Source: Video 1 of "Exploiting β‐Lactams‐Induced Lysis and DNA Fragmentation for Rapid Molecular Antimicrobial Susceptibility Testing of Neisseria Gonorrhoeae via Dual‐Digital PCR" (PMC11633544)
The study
The authors expose N. gonorrhoeae to β-lactams (penicillin, ceftriaxone), which block synthesis of the peptidoglycan cell wall, and study how single cells respond, with the aim of building a rapid antimicrobial susceptibility test.

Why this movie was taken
It is part of the basic single-cell description of the response to penicillin. The bacteria are strain ATCC 43069, classed as penicillin-susceptible, in GW medium with 2 µg/mL penicillin, under a thin agarose pad in a sealed chamber on a confocal microscope. The image is label-free brightfield (63×/1.4 oil DIC objective, enhanced contrast), so grey levels do not report any marker. Single field, no panels. Images were taken every 5 min; the paper's observations cover about 3 h, but the exact span of this file is not stated, and no clock or scale bar is visible in the frames seen. Videos were stabilised for drift as necessary. A faint green band in the last frame is unexplained and may be a video artefact.

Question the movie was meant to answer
What happens to individual susceptible cells over time in penicillin, and do they all behave alike?

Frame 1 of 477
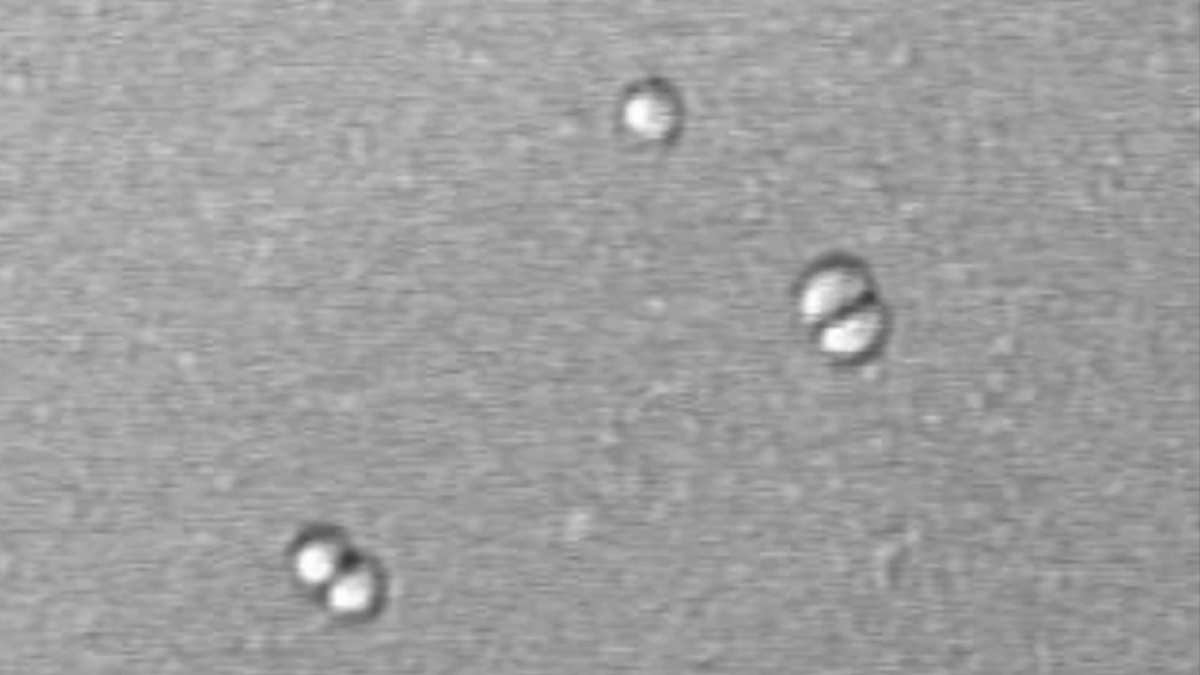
Gonococci are Gram-negative cocci that hold their shape against turgor with a thin peptidoglycan layer between the inner and outer membranes. From other work, they lack the MreB elongation machinery of rods, so much of their wall is built at the septum. Division leaves two daughters joined along flattened faces, the diplococcus. Synthesis by PBP1 and PBP2 must keep pace with hydrolases such as the amidase AmiC and the lytic transglycosylases, which cut the wall so that it can expand and daughters can part. Penicillin acylates the PBPs and blocks new cross-linking while cutting can continue. The experiment asks how long each cell's envelope tolerates that imbalance, and whether all cells fail in the same way.

For now every cell looks intact: all are compact and strongly refractile with smooth outlines, so they still hold dense cytoplasm, and none shows a bulge or a ghost. They differ in cell-cycle stage, though. One is a single coccus, one a small pair with a notched junction, and one a larger pair whose broad, flattened halves meet at a complete-looking septum. That larger pair has probably grown further since its last division. Such differences could affect when each cell responds, since wall synthesis and cutting are concentrated at septa, but one frame cannot show whether the drug has begun to act.

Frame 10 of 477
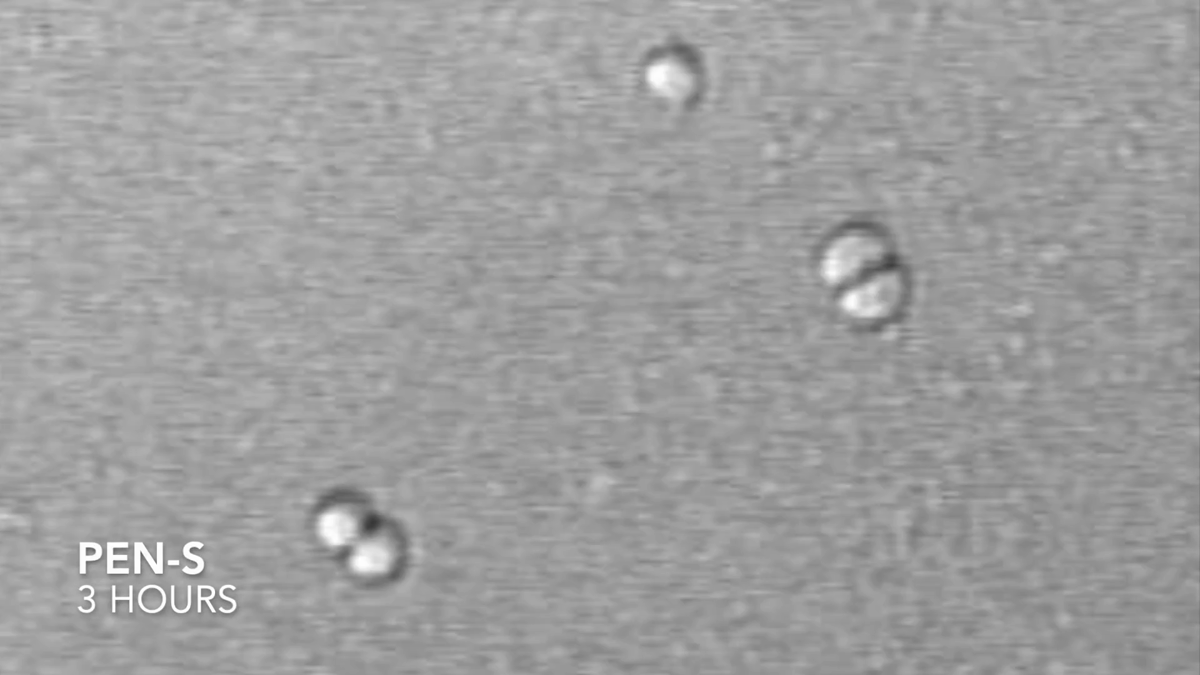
All three units still hold their envelopes intact. The single coccus and both pairs keep their smooth outlines, refractile cytoplasm and sizes, and neither pair has parted or deepened its septum measurably. The picture was held and then advanced once, so one acquisition step has passed, 5 min at the stated interval. The caption says "3 hours", but a file of this length holds 48 acquisitions at this pace, which would be nearly 4 h; elapsed times are therefore uncertain by about a quarter. The cells shifted together, which is stage or pad drift, and the slightly duller interior of the larger pair comes with softer contrast in its neighbours too, so focus explains it better than loss of cytoplasm.

This quiet is expected even if penicillin is already acylating the PBPs. In other bacteria, blocked synthesis does not remove existing wall. Hydrolases must first cut enough old cross-links, and growth must stretch the sacculus, before turgor deforms it. Whether that imbalance has begun here cannot be seen yet.

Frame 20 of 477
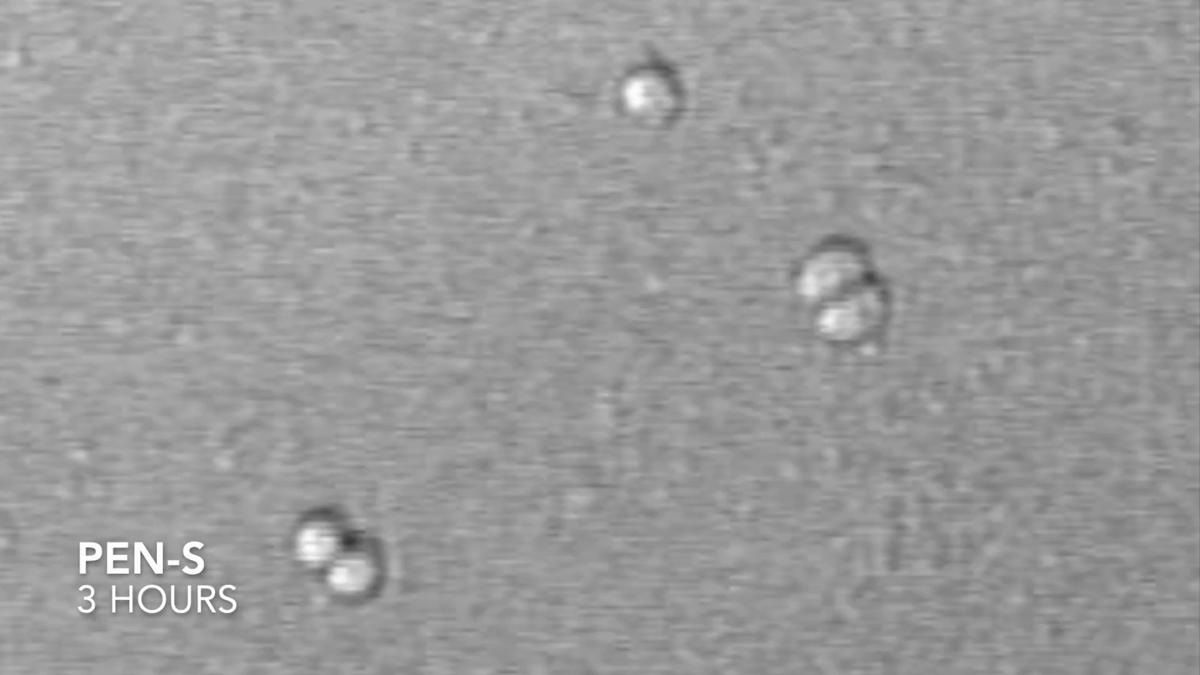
The gonococci are still holding turgor, and no envelope has failed. The single coccus and both pairs remain compact and refractile, with no bulge, ghost or new division. All three moved by the same amount, which is drift. Their spacing is unchanged, so there is no sign of crawling by type IV pili, the way gonococci move on surfaces in other work.

The one possible difference is in the larger pair. Its septal line is less crisp and the interior of one daughter is patchier, while the small pair keeps its sharp notch and bright cytoplasm. That makes the uniform focus change I suggested earlier a less complete explanation, though a slight tilt of the pair could do the same. If it persists, it might be an early disturbance at the septum, where PBP2 builds new wall and penicillin should bite first. The pair's outline has not clearly widened, so nothing yet shows that the wall is yielding.

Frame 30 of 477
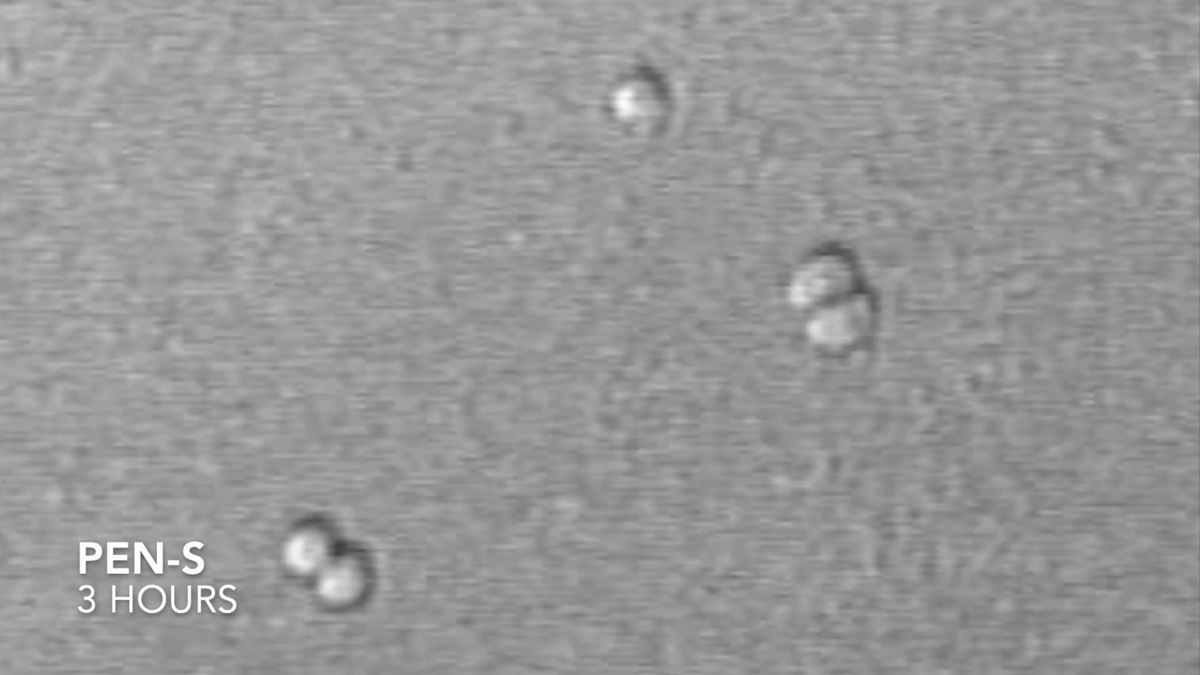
The gonococci still carry their turgor without yielding: the single coccus and both pairs remain refractile and close to their earlier sizes, with no bulge, ghost or separation. They shifted together again, so none has moved on its own.

The larger pair's septum is once more a sharp, continuous line between two evenly filled daughters, so my earlier suggestion of an early septal disturbance does not hold; a small change in tilt or focus explains it better. The small pair's daughters now look slightly fuller and softer, but the change is too slight to separate growth from focus.

Only about one more acquisition step seems to have passed. The existing cross-linked wall is probably still strong enough to bear the load. The lack of visible damage therefore does not show that the PBPs are free of penicillin, and these cells have not yet diverged in their response.

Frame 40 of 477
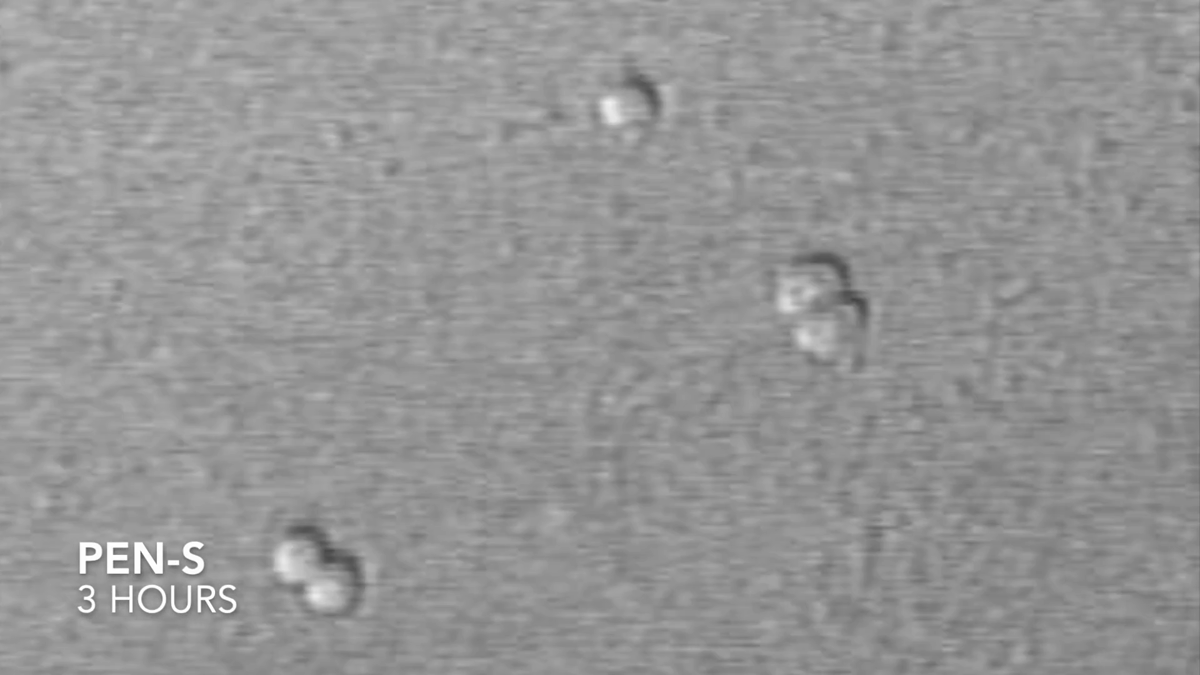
The gonococci are still bearing turgor, and none of the three units has bulged, lysed, divided or lost its dense cytoplasm. They moved together once more, which is drift.

The larger pair's septal line has blurred again and its daughters look patchy, as they did two notes ago before it sharpened. A failing septum would be expected to worsen rather than recover, so this coming and going fits focus or tilt better than penicillin damage. The small pair's notch is also softer this time, which supports focus. Its daughters still look slightly fuller than at the start, so some growth is possible, but blur could account for that too.

If the cells are growing, they are probably still stretching wall cross-linked before the drug acted. Neither pair's outline shows the septal swelling that would reveal cutting outpacing synthesis, and the cells' responses have not yet diverged.

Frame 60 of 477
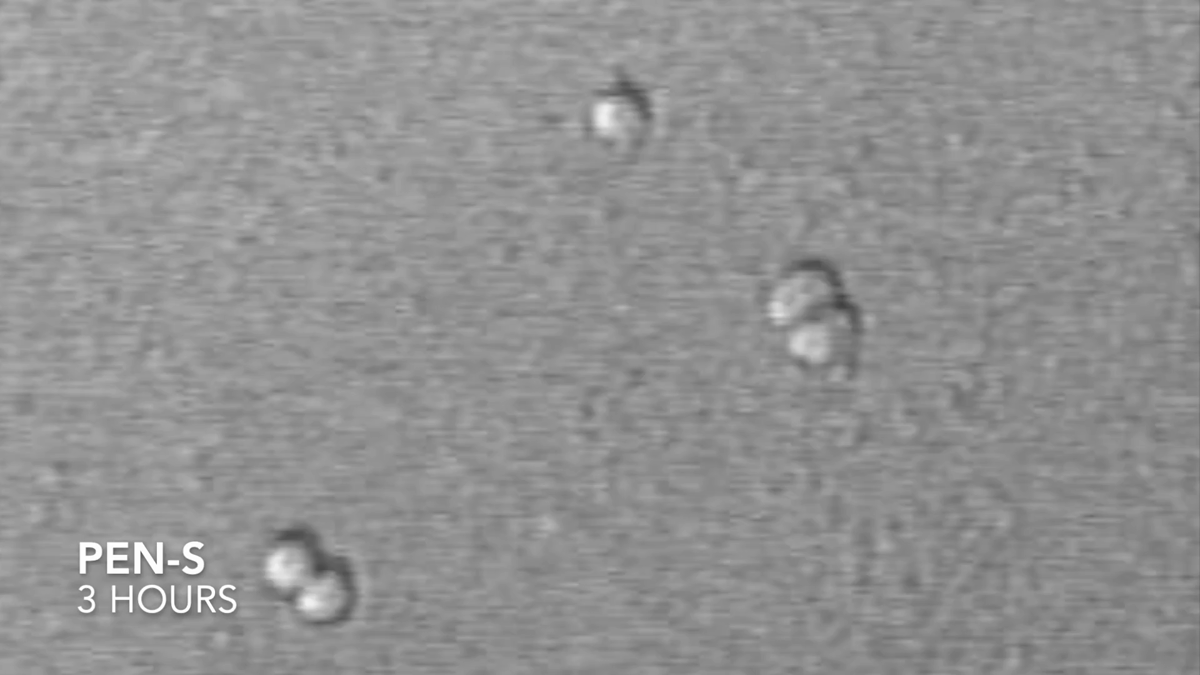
The gonococci still hold their turgor: the single coccus and both pairs keep dense, refractile cytoplasm, with no ghost, lysis or new division. They shifted together, so this is drift, not crawling. Two more acquisition steps have passed.

The larger pair's septum is distinct again, and the shading inside its upper daughter keeps rearranging without the outline widening, which fits focus or tilt better than wall damage. A tiny spot lies just outside the dark rim at the free end of its lower daughter, away from the septum. It has been there since the first image, and only its sharpness changes with focus. It could be a small outer-membrane bleb, which gonococci shed even without drug, or debris. A bulge driven by turgor through a weakened wall would be expected to enlarge, and this one has not, so penicillin need not have caused it.

The small pair keeps its notch, and the fuller look I noted earlier has not progressed, which weakens the case for growth. The cells have not yet visibly diverged.

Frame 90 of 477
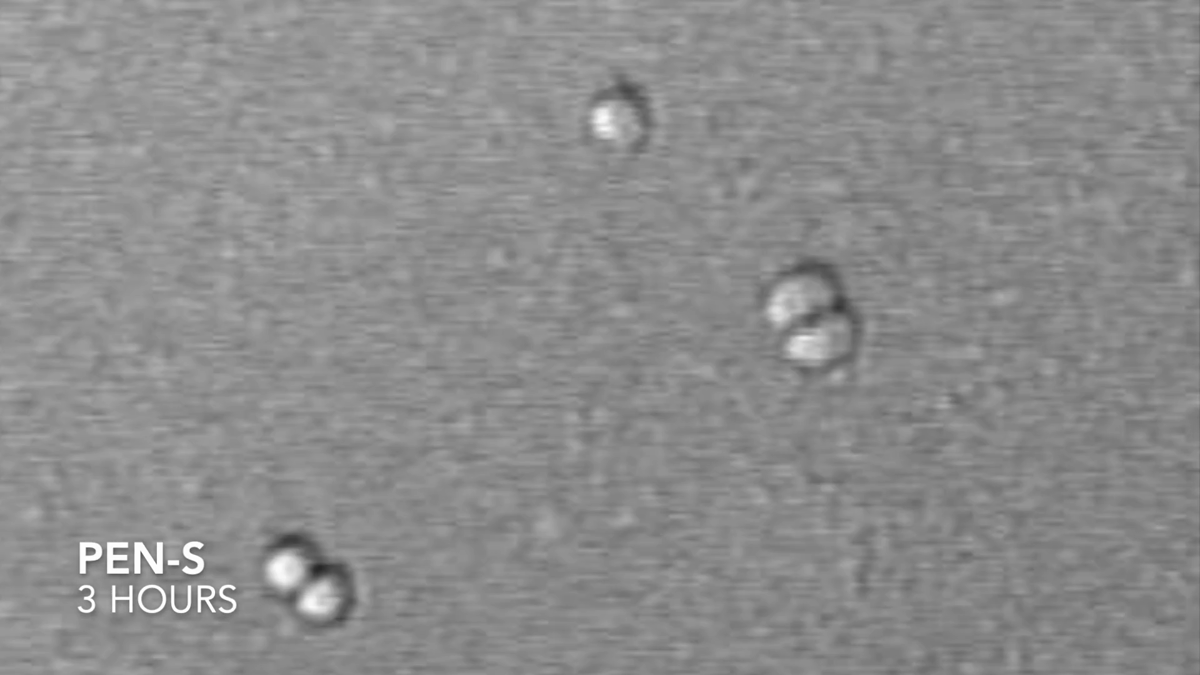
The gonococci still hold turgor and cytoplasm, and none has bulged, lysed or divided. The larger pair's septum sharpens, blurs and sharpens again over successive acquisitions while its outline keeps the same width, so this is again focus or tilt rather than a wall giving way. The small pair's notch is crisp and its daughters are no fuller than at the start, so the growth I suspected earlier is not supported. The spot at the larger pair's free end is still faintly there but no bigger, unlike a bulge driven by turgor.

Nine acquisitions have passed, about 35 min if the caption's 3 h spans the file or 45 min at the stated 5 min. Over a comparable time in the authors' untreated movie, cells of this strain are visibly enlarging and a pair is opening at its septum. Here such growth is absent or too small to see. Half a doubling in volume would widen a coccus by only about 15%, so some growth on old cross-linked wall could still go unnoticed. The treated cells' responses have not diverged from one another.

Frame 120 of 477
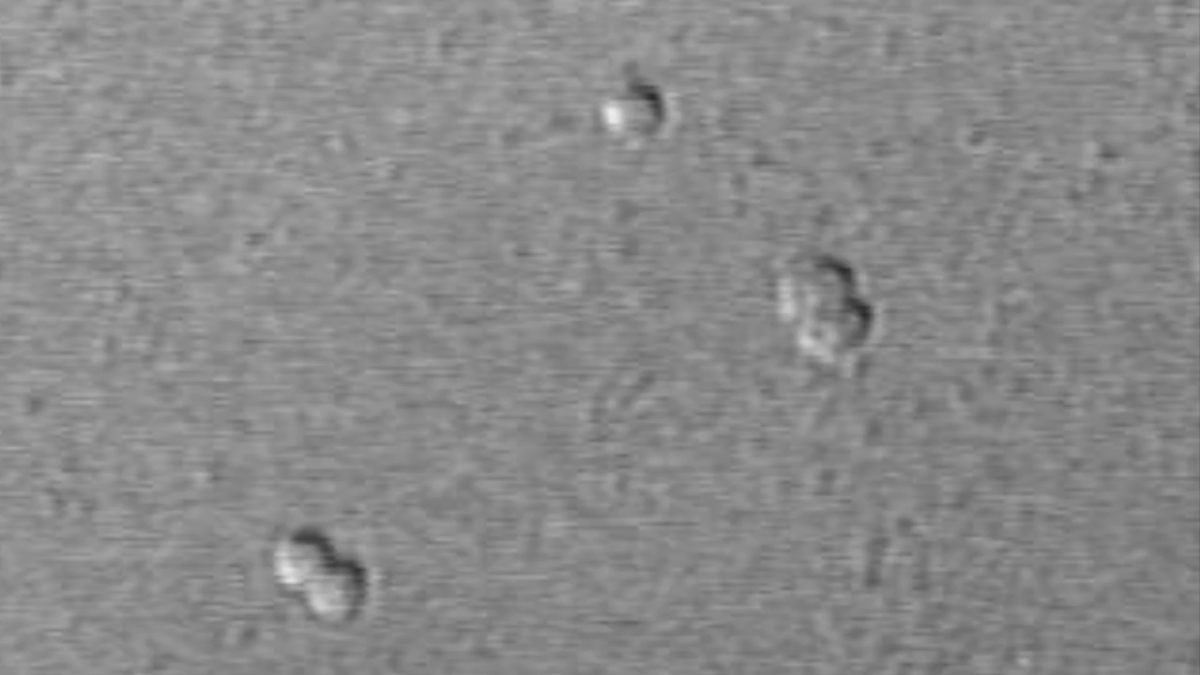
The gonococci still hold together: none has burst, divided or parted, and the shared displacement is drift. The larger pair now looks least like its neighbours. It lost its septal line, regained it one acquisition later, and in the latest image has lost it again, with dull, mottled daughters. The small pair's notch softened in step both times, so focus explains at least part of this, but the single coccus stays bright and the larger pair is the most altered it has been.

Either this pair is more sensitive to focus, being thicker or tilted, or its cytoplasm and septum are beginning to change. Penicillin-blocked septal synthesis with continued hydrolase cutting could probably do the latter, and a pair further through division might show it first. Its outline has not clearly widened, and the spot at its free end remains too faint to call a bulge. If septum and refractility return, focus was the cause; if they stay lost while the neighbours sharpen, the cells have begun to diverge.

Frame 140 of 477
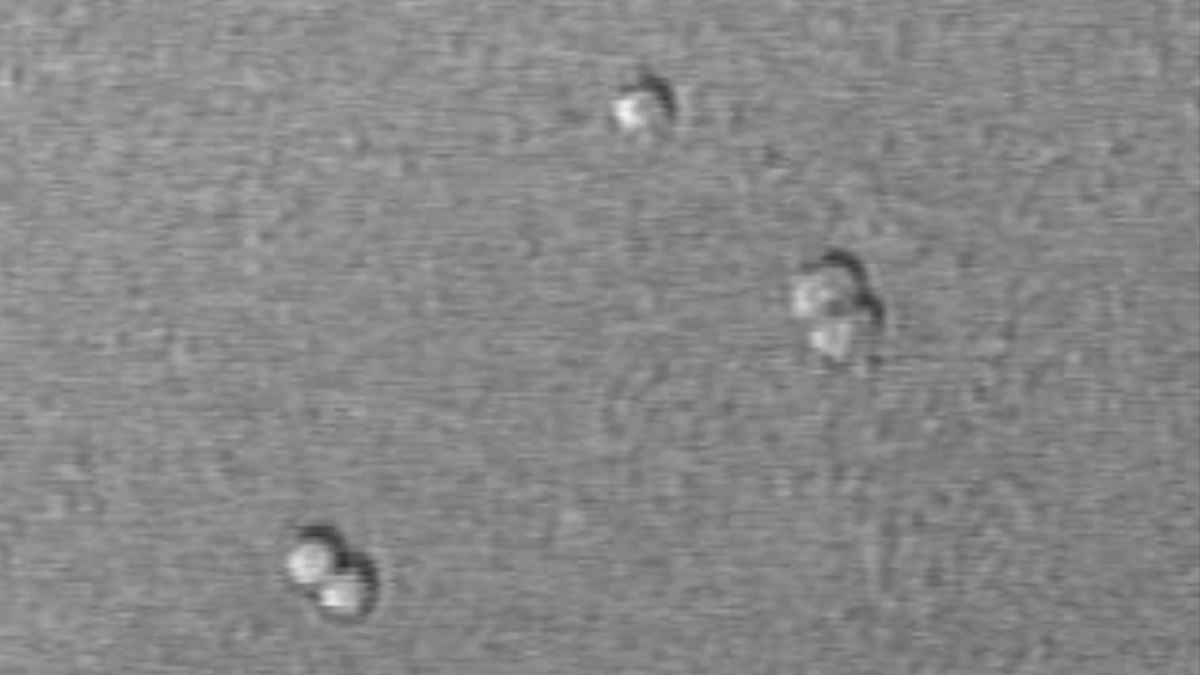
The gonococci still retain turgor and cytoplasm, and none has lysed or parted. The larger pair has partly met the test I set: its daughters are brighter again and a boundary between them has returned, so focus or tilt caused at least part of the earlier loss. The recovery is incomplete, though. The upper daughter stays mottled, with a dull patch beside the septum, and the lower one is bright over only part of its width, while the small pair shows two evenly bright daughters and a crisp notch. Local thinning of cytoplasm or a disturbed septum is possible, but the outline has not swollen as a yielding wall would.

Fourteen acquisitions have passed, about 55 to 70 min depending on whether the caption or the stated interval is right. The single coccus has neither clearly enlarged nor formed a visible septum. In the authors' untreated movie of this strain, the comparable large pair has become a cluster of four by about this time, so a long lag on the pad is an unlikely reason. Penicillin has probably stalled growth and division.

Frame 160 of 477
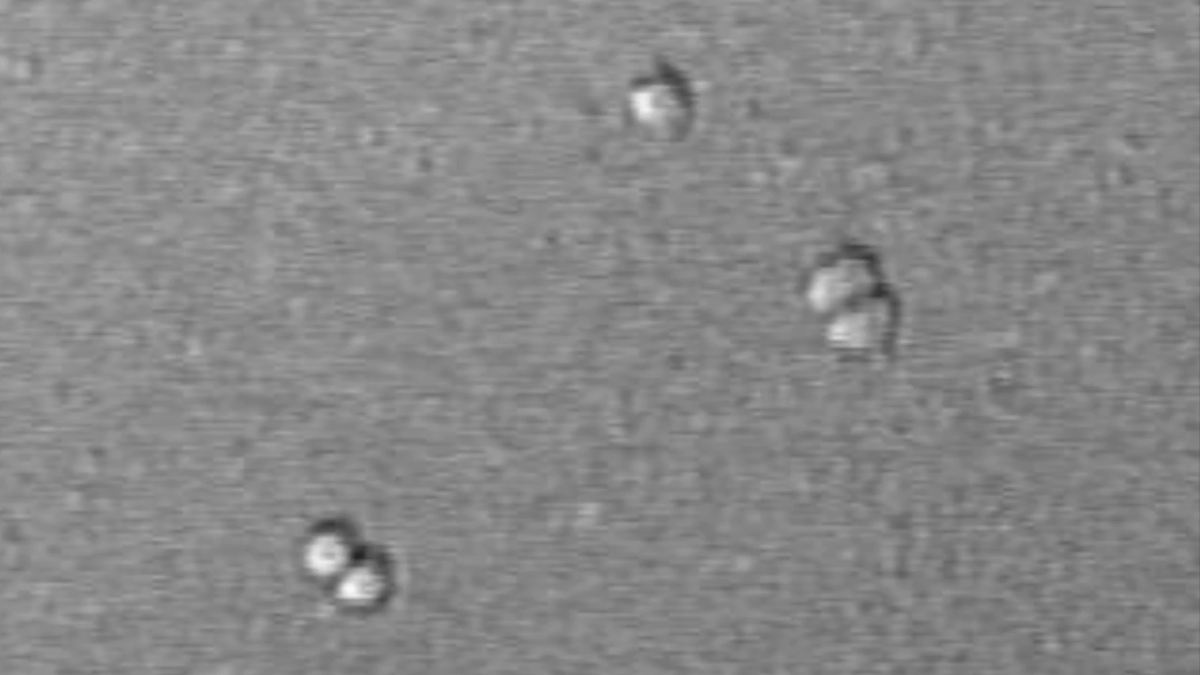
The gonococci still hold turgor and cytoplasm, and the larger pair now passes the test I set earlier. Its septum has returned as a continuous line over two successive acquisitions, and the dull patch beside it has gone, leaving both daughters more evenly filled. Lost cytoplasm or a dissolving septum would not be expected to recover this way, so the local thinning I suggested last time is not supported and focus or tilt explains the mottling better. The small pair sharpened over the same interval, which fits.

The notch between the larger pair's daughters looks clearer, but their spacing has not measurably widened, so hydrolases have not visibly parted them. The single coccus looks slightly fuller on its shaded side, within the range that focus has produced before.

Sixteen acquisitions, or about 60 to 80 min, have passed without a division, while untreated cells of this strain and a penicillin-resistant isolate in the same drug both divide within that time in the authors' companion movies. That fits penicillin stalling septal synthesis while old wall bears the load. The treated cells have not diverged from one another.

